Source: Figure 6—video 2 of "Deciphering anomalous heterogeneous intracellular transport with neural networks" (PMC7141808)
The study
The authors train a neural network on simulated random trajectories to estimate, from short stretches of a track, whether a particle tends to keep its direction (persistent) or reverse it (anti-persistent). They apply it to endosomes and lysosomes tracked in living human MRC-5 lung fibroblasts.

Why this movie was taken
It is the example raw recording for one of three organelle classes compared (GFP-Rab5 endosomes, GFP-SNX1 endosomes, dye-stained lysosomes). The cells stably express GFP-SNX1; sorting nexin 1 is a protein that localises to early endosomes. No drug treatment is mentioned. Single greyscale panel showing GFP fluorescence, with no track overlay, printed clock or scale bar. Live imaging on an inverted fluorescence microscope, 100x oil objective, 37 °C. Field of view 62.88 × 62.88 µm (600 × 600 pixels, about 0.105 µm per pixel). Playback is in real time. The methods give streams of 20 ms exposures for 17 s; the file has 274 frames, so its exact frame interval is unsure.

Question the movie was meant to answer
How do GFP-SNX1-labelled structures move, and does their movement differ between regions of the cell?

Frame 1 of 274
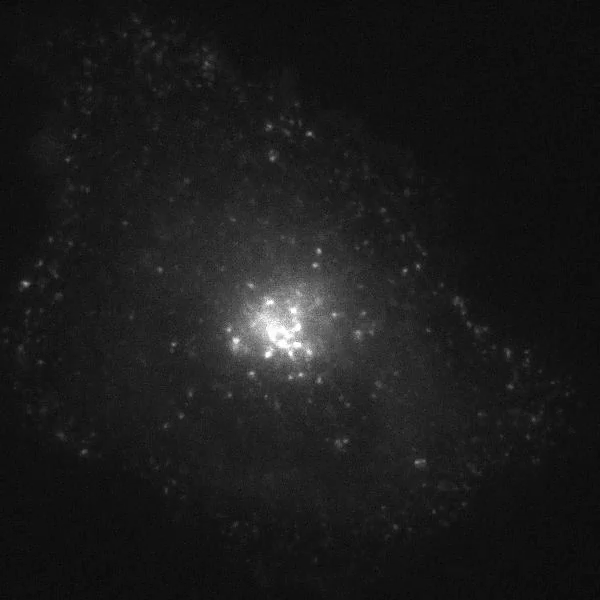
This fibroblast is sorting internalised cargo through endosomes coated with GFP-SNX1. In other work, SNX1 binds PI3P through its PX domain and curved membrane through its BAR domain, helping to form tubules that carry receptors, such as the mannose-6-phosphate receptor, back toward the Golgi. Dynein pulls endosomes toward microtubule minus ends, usually near the nucleus, and kinesins pull them outward, while crowding and tethering can hold them or turn them back. The recording asks how these forces show up as persistent or reversing motion, and whether the balance depends on where in the cell the endosome is.

At the start, the endosomes are strongly polarised. The largest, brightest ones crowd into a central cluster about 10 µm across, probably around the microtubule-organising centre and Golgi, although neither is labelled. One ring-like profile there could be a swollen endosome with a dark lumen or several endosomes packed together. Small, dim puncta line much of the cell margin, where early endosomes would form from incoming vesicles, and only scattered ones occupy the cytoplasm between. The haze around the cluster is probably cytosolic GFP-SNX1 in the thicker cell centre plus out-of-focus endosomes. A single frame cannot yet show which endosomes are being transported.

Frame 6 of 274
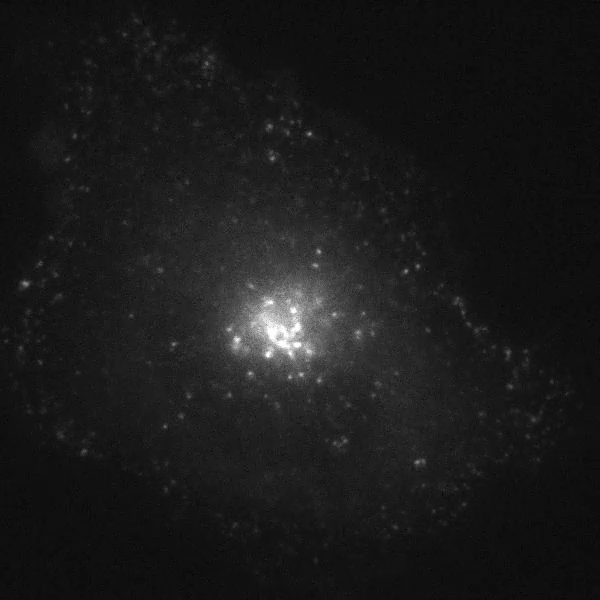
Over this very short interval, roughly 0.1–0.3 s depending on the true frame rate, most GFP-SNX1 endosomes stay where they were. The central cluster keeps its arrangement, including the ring-like profile, and most of the brighter marginal puncta remain in place. The ring's persistence makes it a real structure rather than a chance flicker, but still does not separate one swollen endosome from several packed together.

A few small endosomes just outside the cluster shift by about 0.2 µm. That is small enough to be jiggling in the cytoplasm or position error, though in other cells motors moving at around 1 µm/s could carry an endosome that far in this time. No endosome makes a clear directed run, so persistence cannot yet be judged. The near-stillness is consistent with endosomes being held by tethers, crowding or opposing motors, but the interval is too brief to tell these apart or to compare the centre with the margin.

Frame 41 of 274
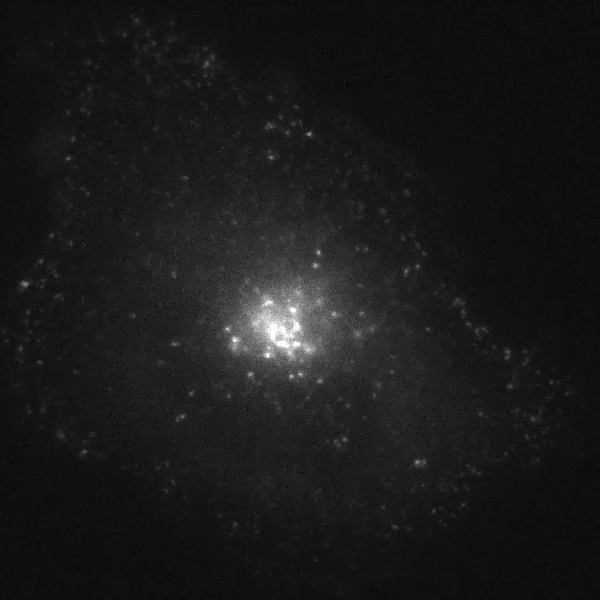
Some endosomes between the margin and the central cluster are now being carried inward, while most others stay held. One to the left of the cluster barely moves at first, then travels about 1.5 µm toward it without an obvious reversal. A second, farther out above and left, starts about midway and covers about 1.7 µm. A third, below and left of the cluster, waits through the first third, then moves about 1.4 µm inward and ends beside an almost stationary endosome. Allowing for the uncertain timing, the later two move at roughly 1–4 µm/s once under way, within the range measured for motor-driven early endosomes in other cells (PMC3167862). The direction suggests dynein, if the microtubule minus ends lie at the cluster. Contact does not show tethering or fusion.

Closer to the cluster, a round endosome becomes elongated. It may be extending an SNX1 tubule, but two unresolved endosomes would look similar.

The cluster and most marginal puncta keep their positions, so persistent motion coexists with confinement. Inward steps outnumber outward ones, but only a handful of endosomes have moved far, too few to establish a regional bias.

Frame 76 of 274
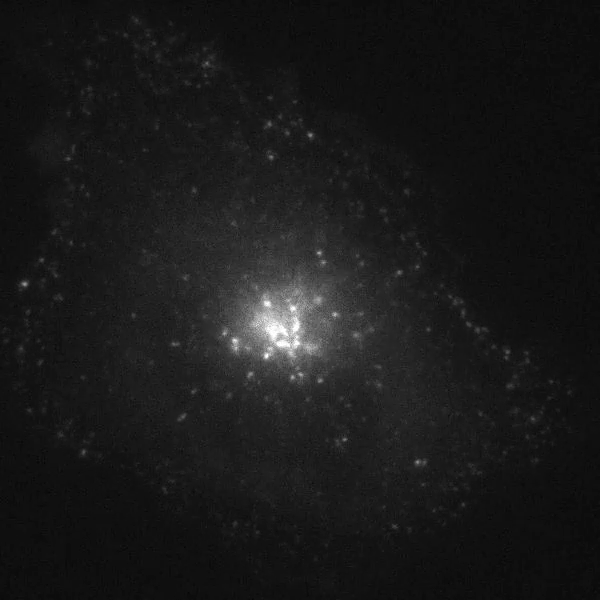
Inward transport continues from several sides of the cell, but not every moving endosome is heading for the centre. One above and left of the cluster stays put, then runs about 1.5 µm inward in a quick burst. Another on the left advances about 1.2 µm, and a third leaves the right margin and moves about 0.7 µm inward. Nearer the cluster on its right and lower right, three more each come in by about 1.3–1.4 µm. Inward runs from opposite sides strengthen the case for a radial microtubule array and dynein, though neither is labelled.

Just above the cluster, one endosome glides steadily about 0.8 µm sideways, past a nearly fixed neighbour. It may be on a differently oriented microtubule, while the neighbour is tethered or its motors are inactive. At the cluster's left edge, another creeps about 0.5 µm outward, perhaps by kinesin or local jostling.

Within the cluster, the endosomes to the right of the ring line up more clearly as a chain. The ring beside them, about 1 µm across, keeps its dark centre. Its stability fits a swollen endosome, although endosomes held in a circle would look similar.

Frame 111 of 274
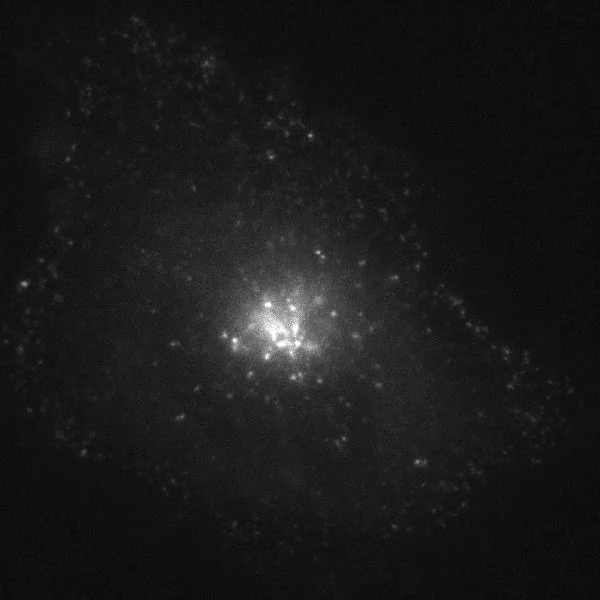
Transport here is stop-and-go: while most endosomes stay held, two make the longest inward runs so far. To the left of the cluster, an endosome that had been parked since the start holds through the first half of the interval, then moves about 2 µm toward the cluster at roughly 2–5 µm/s. Near the upper left margin, another leaves its neighbours and travels about 2.3 µm inward. Abrupt starts and straight inward paths fit dynein engaging, or a tether letting go. In other cells, dynein drives nearly all long inward runs of early endosomes (PMC3167862).

The endosome that left the right margin covers about 0.5 µm more in the first third, then barely creeps, without turning back. Dynein may have stalled, let go or met an obstacle or tether.

Just above the cluster, the lower of the paired endosomes drifts outward by about 0.6 µm until it nearly touches its partner, which hardly moves. This gradual approach, at roughly 0.3–0.9 µm/s, fits kinesin or a microtubule of another orientation, but does not show docking or fusion.

In the cluster, the ring keeps its dark centre and its place. The cluster's edge and most marginal endosomes stay held.

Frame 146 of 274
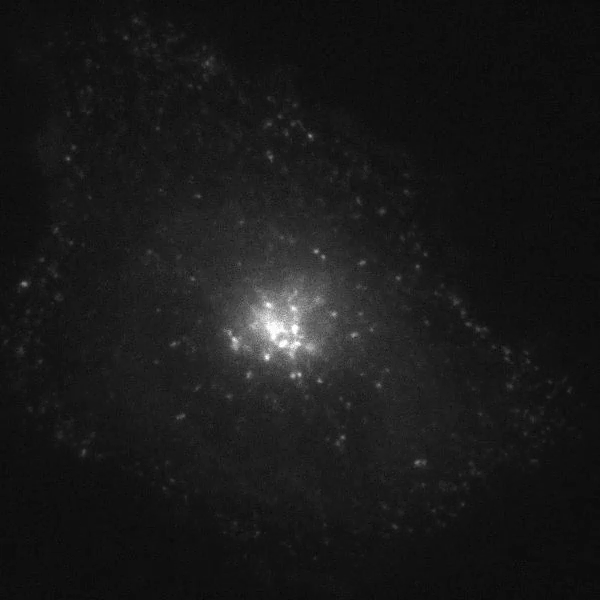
Some endosomes now lose their direction, while others keep theirs. To the right of and slightly below the cluster, an endosome that had run about 1.4 µm inward and then parked turns round and moves about 1 µm back outward. Its neighbour stays fixed, so the endosome itself reverses. A switch from dynein to kinesin would explain this, as would recoil on a tether. Just inside the right margin, another formerly inward-moving endosome shifts about 0.4 µm outward early in the interval, then stays put. It also becomes compact after being elongated, so an inward-pointing tubule may instead have retracted or detached.

Above and left of the cluster, by contrast, one endosome runs roughly 0.9 µm inward in the first half, then nearly stops. A fainter one farther out moves about 1 µm inward. These bursts again fit dynein engaging only intermittently.

At the cluster's left edge, an outer endosome closes in on its brighter neighbour until they form a continuous streak. Tubule bridging, clustering or simple overlap could produce this. The pair above the cluster instead separates slightly and stays distinct, so their earlier contact did not lead to fusion. Most clustered and marginal endosomes remain confined.

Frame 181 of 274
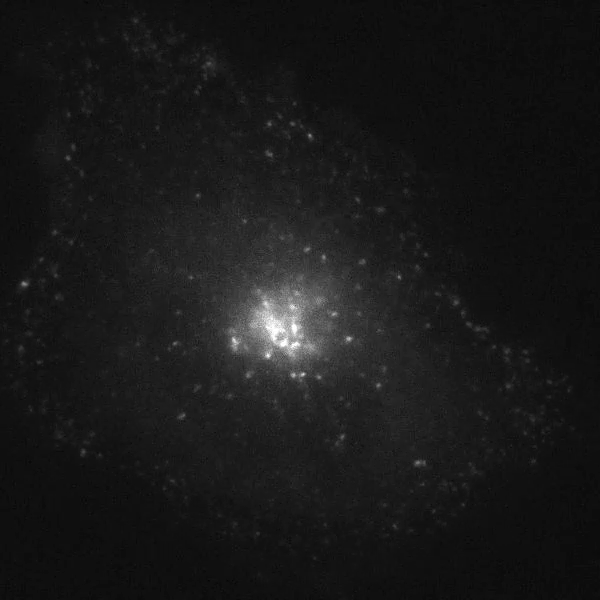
The longest outward run so far happens here. An endosome above and left of the cluster, having earlier moved inward, travels steadily about 3.6 µm away from it, at roughly 1.5–5 µm/s, dimming as it goes. Nothing nearby moves with it, so kinesin on a radial microtubule is the likely driver, though neither is labelled.

Inward delivery also continues. The left-side endosome that had paused after its long run sets off again, moves about 2 µm and stops exactly where a fainter, stationary endosome sat. From then on a single spot remains, about as bright as the two combined. Docking or fusion would give this; so would two endosomes too close to resolve.

Held endosomes can also be released. The one parked above the cluster barely shifts at first, then travels about 0.7 µm sideways in the last third while its partner stays put. This sudden start, at roughly 1–3 µm/s, suggests a motor engaging or a tether releasing.

Right of the cluster, another endosome creeps inward by about 0.7 µm. Left of the cluster, the streak shortens as its outer end draws in. The ring keeps its dark centre. Most other endosomes stay confined.

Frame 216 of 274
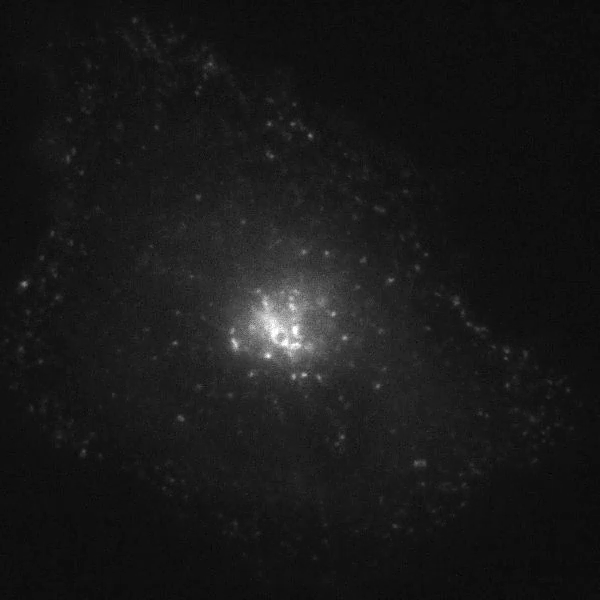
Inward transport picks up again. Above and left of the cluster, an endosome that had drifted slightly outward turns and begins a steady inward run of about 2 µm. Near the upper left margin, one that had hardly moved since the start sets off inward by about 1.2 µm. To the lower right of the cluster, another runs about 1.4 µm inward in the middle of the interval, then stops. These starts are staggered, so local dynein engagement, rather than a shared flow of cytoplasm, probably drives them. The endosome that made the long outward run now waits at its far end, without returning yet.

Above the cluster, the paired endosomes go separate ways: one edges slightly sideways and then toward the cluster, while the other moves about 0.5 µm outward. Their gap widens from about 2 to 2.5 µm. Dynein on one and kinesin on the other would explain this, as would differently oriented microtubules.

Between the right margin and the cluster, another endosome travels about 0.9 µm inward, mostly in the first two-thirds, then pauses without turning back.

The ring keeps its dark centre and stays in place. Most other clustered and marginal endosomes stay confined.

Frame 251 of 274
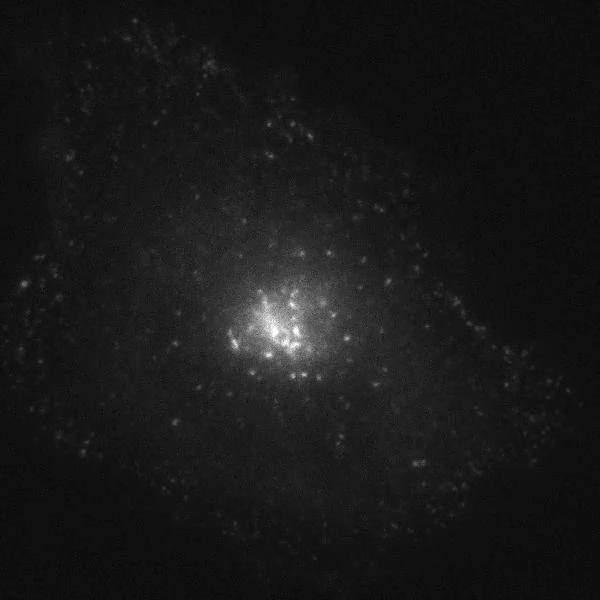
Inward transport dominates, with several long runs at once. Above and left of the cluster, the endosome already under way covers another 3.3 µm at roughly 1.5–5 µm/s without a clear stop, the most persistent motion so far. The one that had run outward and waited now appears to come back by about 2.7 µm, so it travels both ways. Its return fits dynein taking over from kinesin. From the upper left margin, a third advances about 2 µm.

Some outward movement continues. Below and left of the cluster, an endosome moves about 0.7 µm away from it, mostly in the first two-thirds of the interval, then slows without turning back. Kinesin is likely, although an unusually oriented microtubule would also allow dynein. The pair above the cluster separates further, from about 2.4 to 2.9 µm, again mostly early.

At the cluster's left edge, two adjacent spots rejoin as a continuous streak. Repeated joining and separating fits a flexing tubule or endosomes shifting in and out of overlap, and argues against completed fusion.

The ring still has its dark centre. Most endosomes, central and marginal, move little, so confinement still dominates on this timescale.

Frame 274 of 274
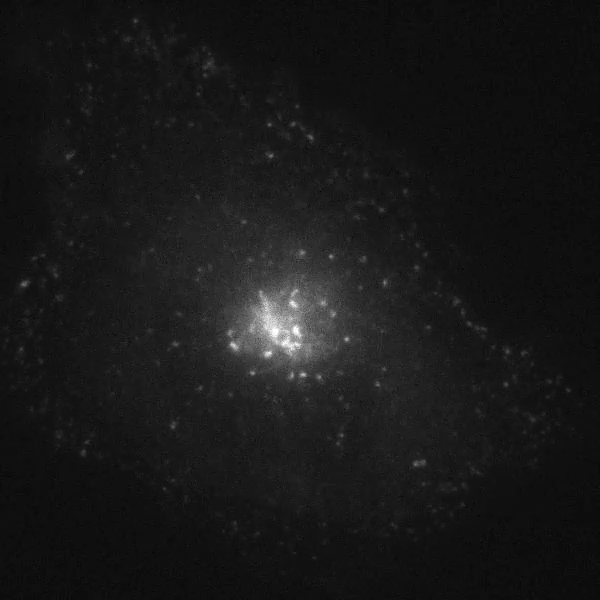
The recording ends with inward runs still in progress. The endosome above and left of the cluster adds about 1.8 µm to its long run, slowing only near the end, and the one from the upper left margin adds about 1.5 µm. A third, farther out on the same side, restarts after a long pause and covers about 1.2 µm. All three keep the direction of their earlier runs, which fits dynein on a radial microtubule array. Against this, the endosome below and left of the cluster creeps about 0.4 µm farther outward. Keeping its direction after slowing fits kinesin re-engaging. On the right, another creeps about 0.3 µm inward.

At the cluster's left edge, the streak separates again into two spots, further evidence against completed fusion. Two profiles along the cluster's upper edge become more continuous and thread-like. They may be SNX1 tubules, although aligned endosomes or a focus change could look similar. The ring keeps its dark centre.

Across the movie, most endosomes stay confined, while a minority make stop-and-go runs of up to several micrometres, mostly inward. Active transport is most frequent between margin and cluster, but crowding hides movement within the cluster.

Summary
The fibroblast keeps most GFP-SNX1 endosomes confined while moving a minority in stop-and-go runs, mostly toward a central cluster of larger endosomes, probably near the microtubule-organising centre. In HeLa cells, retromer-SNX structures move both toward and away from the centre, and centre-directed movement is toward microtubule minus ends, consistent with dynein (PMC2714578). Motors and microtubules are not labelled here.

Times are ranges because the recording lasted about 5.5 s (20 ms per frame) or 17 s. Endosomes left and below the cluster ran about 1.5 µm inward by 0.8–2.5 s, and others followed from several sides by 1.5–4.7 s. Two runs of about 2 µm came by 2.2–6.8 s. One right-side endosome reversed by 2.9–9 s. By 3.6–11 s, one endosome had run 3.6 µm outward and another had joined a stationary endosome. From about 3.8–12 s to the end, one endosome above and left of the cluster ran nearly 7 µm inward. Speeds of about 1–5 µm/s while running fit motor transport. The cluster, including a ring about 1 µm across with a dark centre, kept its overall arrangement.

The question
The movie answers this partly. It shows clearly that persistent runs, pauses and confinement coexist. Of 192 endosomes tracked throughout, 28 ended more than 0.5 µm nearer the cluster and 5 farther away. Outward runs also occur (frames 181 and 251), and reversals are real but uncommon: one endosome goes 1.4 µm in and 1 µm back out (frames 41–146), and another runs out and appears to return (frames 139–274).

Regionally, net movement above 1 µm was commonest 6–18 µm from the cluster's middle (15 of 50 tracked throughout), rarer farther out (9 of 124) and within the cluster (2 of 18). This supports a regional difference, but does not prove it: crowding and haze hide motion in the cluster, fast or dim endosomes drop out of long tracks, and this is one cell. Persistence by region needs more cells and a confirmed frame interval.

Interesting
1. One endosome above and left of the cluster moves inward, runs about 3.6 µm outward, waits, then appears to come back (frames 76–274). The outward run is clear; its identity on the dim return leg is less certain. Dynein and kinesin probably share this endosome. Imaging labelled microtubule plus ends, and acute inhibition of dynein, would show which motor works on each leg.

2. Contacts between endosomes have different outcomes. A left-side endosome runs onto a stationary one and a single spot, about as bright as both, stays to the end (frames 160–274). Two others above the cluster nearly touch, then part to about 3 µm (frames 111–274). Fusion in the first case and missing tethers in the second are guesses, because depth is unknown. Volumetric imaging with labelled EEA1 and a content-mixing assay would help.

3. A two-spot profile toward the lower right margin keeps its place to within about 0.1 µm from frame 1 to 274 while others travel. This is clear, and suggests anchoring; the endoplasmic reticulum tethers endolysosomes in other cells (PMC8316374), but the anchor here is unknown. Labelling endoplasmic reticulum and actin, then depolymerising actin or microtubules separately, would show what holds it.

